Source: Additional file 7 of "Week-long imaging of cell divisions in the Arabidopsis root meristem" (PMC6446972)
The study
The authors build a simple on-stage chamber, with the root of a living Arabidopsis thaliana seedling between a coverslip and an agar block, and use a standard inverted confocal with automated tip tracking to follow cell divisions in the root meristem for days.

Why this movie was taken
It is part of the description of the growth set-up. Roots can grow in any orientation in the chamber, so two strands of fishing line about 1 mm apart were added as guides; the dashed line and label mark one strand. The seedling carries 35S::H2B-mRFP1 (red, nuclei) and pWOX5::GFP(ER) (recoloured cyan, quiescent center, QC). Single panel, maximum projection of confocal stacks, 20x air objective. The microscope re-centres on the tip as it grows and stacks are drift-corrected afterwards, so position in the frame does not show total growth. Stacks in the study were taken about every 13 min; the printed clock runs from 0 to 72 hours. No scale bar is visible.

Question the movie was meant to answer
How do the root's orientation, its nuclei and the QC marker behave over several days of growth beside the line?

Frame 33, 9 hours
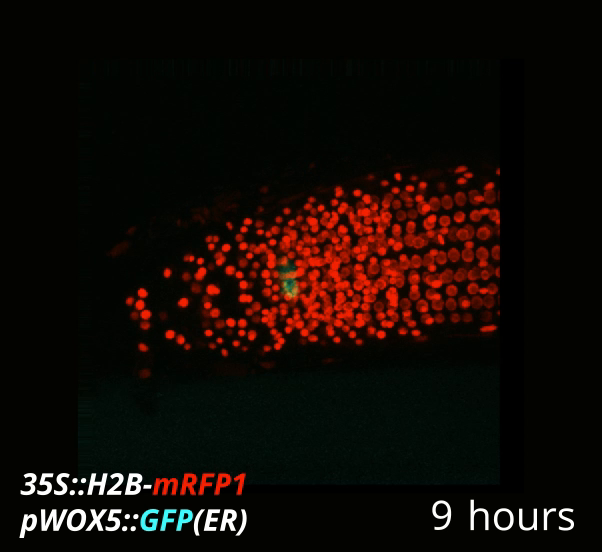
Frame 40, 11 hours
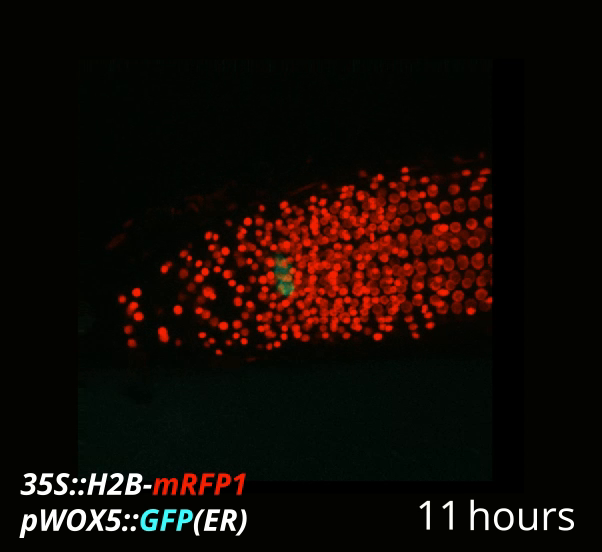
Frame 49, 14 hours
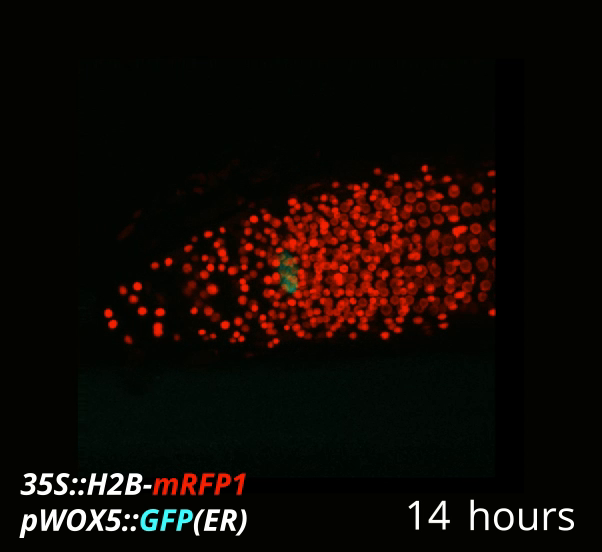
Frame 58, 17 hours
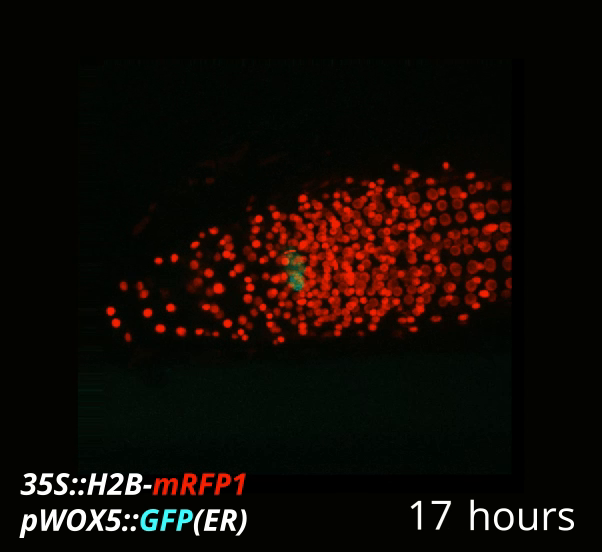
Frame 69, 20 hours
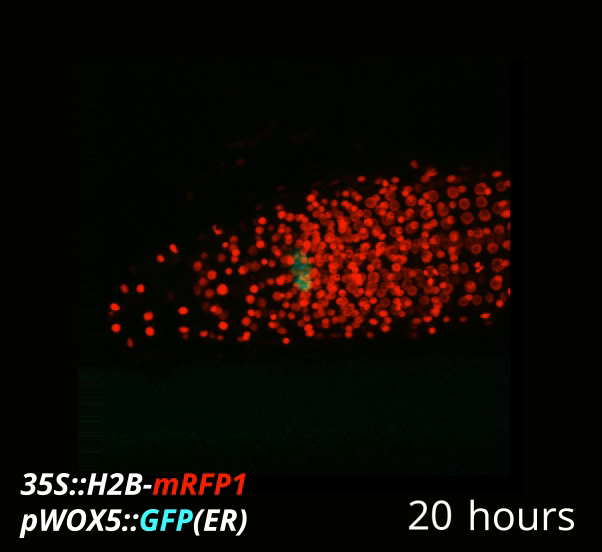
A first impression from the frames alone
Two cap layers are lost in successive rounds, with nuclear signal spreading into cell outlines as nuclei fade. Seen: a leading row of cap nuclei separates from about hour 9, stands clear by hours 22-24 and is gone by about hour 43. A second group moves ahead from about hour 36, is separated by hour 61 and is gone by hour 68. Faint diffuse signal fills some of the outlines as nuclei fade, most clearly in the second round. Known: Arabidopsis distal cap cells are shed in packets and die during and after release. Inference: the gap opens many hours before the nuclei are lost, so separation appears to precede nuclear breakdown. The second layer loosens while the last of the first layer is disappearing, which suggests that release of one layer permits or triggers loosening of the next. With only two rounds, this could equally be a timer.

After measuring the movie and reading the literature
Root-tip cap cells die layer by layer
Over three days one root loses two successive tiers of cap nuclei about 40 hours apart, often abruptly and sometimes with the red label flooding the cell, which fits the known turnover of the root cap; the film cannot show whether cells separate before they die or whether losing one layer sets off the next.

First, what cannot be tested: walls, viability and nuclear envelopes are unlabelled, so neither the order of separation and death nor a trigger between layers can be settled here. A test of whether fill joins the living cap gave no more contact than control frames.

The cap at an Arabidopsis root tip is renewed from inside and lost from outside. The first reader saw two cap layers lost in turn, red label spreading into cell outlines, and proposed that layers separate before nuclei break down and that losing one frees the next.

The losses are real in this one root. Bright nuclear area in the first tier falls from about 650-690 px at 16-19 h to nothing by 37 h; in the second from about 350-440 px to nothing by 69 h. Half-losses are about 40 h apart. Of 16 tracked nuclei that vanish for good, 9 go within one 18-minute frame and 7 do not. Red rises beside the vanished nucleus, on the side towards the quiescent center, in 7 of 16, against about one expected; 9 of 16 show no measurable fill. By eye fill appears in both rounds, but five of the seven measured cases belong to the first. Escape of nuclear contents at death is the likely cause, by inference.

The gap is not proof of separation. Part of it opens because rear nuclei vanish, and fill from dying cells enters it in some cases. Published imaging finds nuclei at the distal pole of outermost cap cells, which would leave such a gap in an attached layer. Earlier separation remains possible, and one packet in file 5 leaves with bright nuclei.

The trigger idea is not supported either. The second tier starts moving near 16 h, before half of the first is lost, and only 2 of 9 tracks move faster just after that loss than just before. It does speed up between 10-16 and 22.5-29 h (6 of 6 tracks), but inner cap nuclei speed up at the same time. Two rounds cannot separate trigger from timer.

Similar loss is seen by eye in 2 of 4 other movies, files 5 and 12; file 14 seems to be the same root and file 15 cannot test it.

The source paper, in the text passages and figures opened, does not report cap loss. The phenomenon is known: living layers slough about every 38 h, with nuclei of the next layer moving before the outer one detaches; root cap death includes abrupt nuclear leakage; columella cells die during and after shedding. This is an ordinary example.

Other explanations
1. Separation many hours before death. FOR: leading nuclei advance faster (2.07 px/h, n=5, against 0.6-1.1 nearer the QC at 14-21 h); one packet in file 5 leaves with bright nuclei; separation of living cells is published; no continuous contact was shown. AGAINST: some fill lies in the gap (7 of 16) and rear nuclei vanish to make part of it. Probability 0.4 for this root; not excluded.
2. Loss of the first tier triggers the second. FOR: second-tier movement starts near 16 h, close to the first losses; 6 of 6 paired tracks are faster at 22.5-29 than at 10-16 h. AGAINST: it speeds up before half-loss; nuclei of the inner cap speed up at the same time (median 0.33 to 1.22 px/h, n up to 18), so the change is not specific to that tier and may include registration; no rise follows the loss (2 of 9 faster at 22.5-29 than at 16-22.5 h; 2 of 8 at 29-36 h). Probability 0.15; a timer is equally open.
3. Bleaching, focus or depth. AGAINST: one-frame losses beside bright neighbours in a maximum projection, with fill in 7 of 16. Could explain some losses without fill. Probability 0.05 for the main effect.
4. Stress from imaging or the line. AGAINST: similar events in file 5 without a line; mitoses in the four films stay roughly level. Phototoxicity not excluded. Probability 0.05.

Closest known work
Nearest: PMC9245187 (passages opened). Arabidopsis caps tracked under agar for up to 6 days through three detachments, a layer sloughing about every 38 h as living cells; second-layer nuclei move from proximal to middle a few hours before the outer layer starts to detach, and outermost nuclei go to the distal pole. Same: periodic layers and overlapping changes in successive layers. Different: no nuclear rupture in the passages read.
PMC7615778 (passages opened): abrupt leakage of nuclear reporters in dying lateral root cap cells; columella packets die during and after shedding. Different: cell type, NLS reporters, 3-min frames.
PMC10231456 (passages opened): columella shed as living packets, dying during and after release.
PMC7154840 (passages opened): review; IDL1/HSL2 appear to coordinate separation and new layer production.
Left as new: at most the per-nucleus timing in this chamber, from one root. Shi 2018 and Huysmans 2018 are known only through these papers.

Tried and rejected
Automated QC-and-axis tracking of files 5 and 14 failed, so those were judged by eye. Box medians and row-averaged difference profiles were too diluted to show fill; the maps and the per-nucleus test replaced them. The row contact test came out no different from controls, so I dropped the claim that fill reaches the living cap. My earlier statement that the second tier drifts from about 12 h is changed to about 16 h. Track endings with persisting signal are linking failures and were excluded from the 16. Conservation of red signal was not tested because the display is saturated and compressed.

